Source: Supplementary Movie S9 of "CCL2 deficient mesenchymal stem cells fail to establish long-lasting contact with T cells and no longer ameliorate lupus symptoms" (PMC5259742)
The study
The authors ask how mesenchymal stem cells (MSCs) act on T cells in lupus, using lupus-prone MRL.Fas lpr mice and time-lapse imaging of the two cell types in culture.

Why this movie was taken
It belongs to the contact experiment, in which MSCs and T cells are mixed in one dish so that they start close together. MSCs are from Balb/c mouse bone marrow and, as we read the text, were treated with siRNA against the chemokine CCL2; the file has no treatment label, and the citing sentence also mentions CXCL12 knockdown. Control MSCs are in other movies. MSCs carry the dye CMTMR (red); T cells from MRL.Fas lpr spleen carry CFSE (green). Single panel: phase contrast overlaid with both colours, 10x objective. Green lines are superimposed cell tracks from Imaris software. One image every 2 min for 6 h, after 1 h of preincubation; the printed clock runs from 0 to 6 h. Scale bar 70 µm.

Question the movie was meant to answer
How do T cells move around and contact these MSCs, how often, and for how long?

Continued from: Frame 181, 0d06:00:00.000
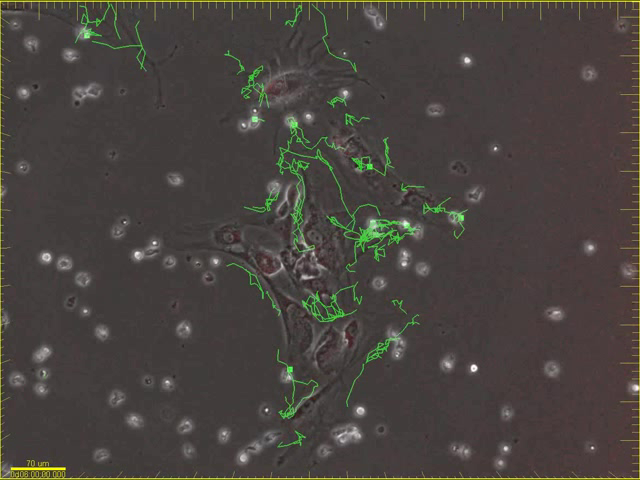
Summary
Motile lupus-prone T cells and attached MSCs form a system of chance encounter, local adhesion and release. T cells crawl over open substrate, meet an MSC, then pause, follow its border or leave. At 0:00 most lay singly off the MSC island. By 2:00 several occupied its edges; one had left the upper MSC after more than an hour, and another, on the upper MSCs from the start, stepped off at about 1:48 and returned by 2:22. A third stayed along the lower-left edge from about 1:36 to 3:52. The pocket below the central MSCs emptied by about 2:42, and T cells then gathered at the right edge, where some were still present at 6:00. Between 2:38 and 5:14, T cells repeatedly moved along MSC borders and reversed, at speeds from about 2 to 7 µm/min. This fits adhesive guidance better than steady attraction, though a weak cue remains possible. T cells also formed and dissolved groups with each other. Meanwhile MSCs changed shape: the upper one contracted, spread and sent out processes, withdrew its tail by about 4:10 and drew into an oval by 4:44. T cells beside MSCs rose from about 6 or 7 to 11–13, but those on bare substrate also doubled, so no selective crowd formed by 6:00.

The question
The movie answers this partly. T cells wander, reach these MSCs repeatedly, and stay from a few minutes to more than two hours; fast crawling alternates with local searching. Frames at 2:00, 3:38, 5:00 and 6:00 show a changing handful of T cells at the MSCs, and the intervening movie shows arrivals and departures. Contact frequency cannot be given reliably, because tracks favour cells near MSCs and phase overlap does not prove membrane contact. If CCL2 is silenced here, contact does not strictly require MSC-derived CCL2 at normal levels. In other work, human MSCs used CCL2 to attract mouse T cells [PMC7077055]. A companion movie (S7), also without a treatment label, shows T-cell tracks knotted tightly around several compact MSCs, so longer retention is possible, but MSC shape differs too. Whether silencing reduces contact needs labelled controls, knockdown confirmation and replicate fields.

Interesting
T cells reuse MSC borders and reverse along them (2:38–2:50, 3:28, 5:14). Adhesion molecules or deposited matrix may form paths. Confidence in the behaviour is good, in the mechanism low. Test by blocking integrins, ICAM-1 or VCAM-1, and by tracking every T cell.

One T cell crawls onto the upper-right MSC, thins and loses its halo at 5:10–5:14, and does not round up again soon afterwards. It may be spreading on the MSC or sliding beneath it. Confidence in the disappearance is good, in its meaning low. Test with lasting membrane labels and confocal sections.

T cells form doublets and groups away from MSCs, and one lasting doublet moves about 50 µm as a unit after 4:46. This could reflect activation or simple stickiness. Confidence in the grouping is good, in its cause low. Test with CD69 and CD25 staining, LFA-1 blockade and T cells cultured alone.

One T cell became lumpy by 1:36 and shrank to a remnant by 2:26, and another dimmed to a small dark body by 3:38, so some cells probably die despite defective Fas. Death is likely, its route unknown. Other compact cells stayed intact, and one probably re-spread, so rounding alone is a poor marker. Test with live caspase and membrane-integrity dyes, with and without caspase inhibition.

